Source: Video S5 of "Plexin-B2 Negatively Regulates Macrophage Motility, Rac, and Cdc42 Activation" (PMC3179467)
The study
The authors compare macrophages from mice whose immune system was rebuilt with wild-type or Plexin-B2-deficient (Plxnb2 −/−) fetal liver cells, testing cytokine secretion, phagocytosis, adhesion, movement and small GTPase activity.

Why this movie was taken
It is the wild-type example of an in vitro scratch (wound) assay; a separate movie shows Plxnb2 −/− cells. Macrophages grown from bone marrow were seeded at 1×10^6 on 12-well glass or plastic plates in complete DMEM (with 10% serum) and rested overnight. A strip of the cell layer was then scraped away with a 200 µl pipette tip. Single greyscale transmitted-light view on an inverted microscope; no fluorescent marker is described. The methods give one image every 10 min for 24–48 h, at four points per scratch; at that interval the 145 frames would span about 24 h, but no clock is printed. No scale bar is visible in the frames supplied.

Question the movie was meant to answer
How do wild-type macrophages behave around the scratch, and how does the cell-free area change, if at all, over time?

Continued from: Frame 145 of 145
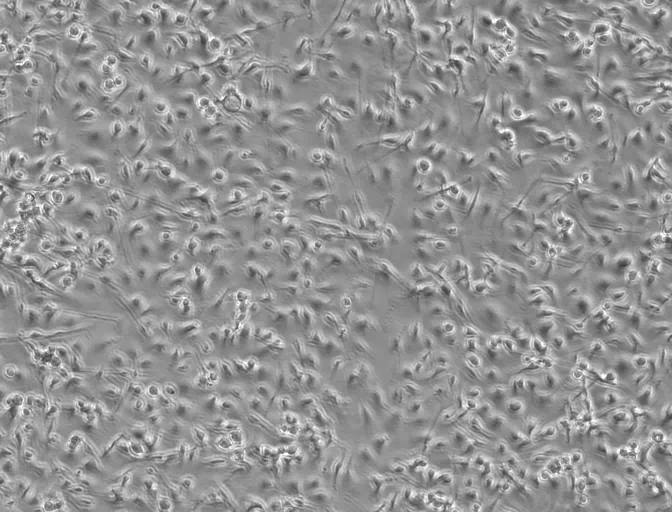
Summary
Bone-marrow macrophages crawl as individuals. In macrophages generally, actin-driven protrusion, substrate adhesion and myosin-driven rear retraction power this crawling, and Rho-family GTPases coordinate it. Here, with no junction-bound sheet, arrivals and departures together set how full the scratch is. Times assume 10 min per frame.

At 0 h two crowded flanks bordered a sparse strip that already held scattered cells. Filling was fastest at the start: by about 2 h 40 min the bare part of the central strip had fallen from nearly 60% to about a quarter, with more cells entering from the right than the left. The strip then partly reopened until about 4 h. Slow, uneven filling brought the bare part down to about 13% by 10–11 h, the lower half reopening as the upper half filled. From then until about 17 h arrivals and departures balanced, and bare patches only moved about. Filling then resumed, mainly in the left-hand half in the last hours, and at 24 h a thin, broken lane remained nearer the right population, with about 5% of the strip bare. Throughout, cells extended, shortened and exchanged places, and rounded clusters joined and split.

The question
Wild-type macrophages move into the scratch one by one, and the cell-free area falls markedly over about 24 h without closing fully. The movie answers this clearly in outline: the broad strip of frame 1 is about half filled by 15, reopens somewhat by 25, narrows by 66, is unchanged overall at 102, and is a broken lane at 145. Filling is thus reversible and has a long plateau. The cause is only partly answered. Net dispersal from crowded to sparse substrate is the simplest reading, but the flanks did not visibly thin, so cells from outside the view, spreading of clustered cells or division probably contributed. Gap sensing is untested. In the companion Plxnb2 −/− movie, a narrower scratch is almost filled within about 80–90 min and stays filled, so slow, incomplete filling is not a general limit of macrophage crawling in this assay. That fits Plexin-B2 restraining dispersal, and loss of Plexin-B2 in myeloid cells is reported to disorganise macrophage positioning after injury in other work (review, PMC13608289). One field of each genotype, with different starting widths, cannot prove it.

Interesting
1. Rounded clusters repeatedly form, split and regroup, and one dense rosette held together for nearly two hours. They may be weakly attached living cells, dying cells or both. The remodelling is clear, but the cells' identity is uncertain and focus affects their appearance. Viability and caspase dyes with labelled macrophages would test survival and uptake.

2. The right side gains more in the first hours, but the left half of the strip fills more completely at the end. Local density, scrape damage or substrate could differ early, or this may be chance; the late reversal argues against a fixed difference between flanks. I am fairly confident of both phases, but not of their cause. Replicate scratches, density measurements and removable-barrier gaps would test it.

3. Long processes vary greatly in lifetime: some vanish within a few frames, while an oblique cell in the lower strip held its place for over an hour. Slow rear release may explain the longer-lived ones. Confidence is moderate because cells are hard to trace. Sparse membrane labelling, adhesion reporters and myosin or ROCK inhibition, imaged every minute, would test this.

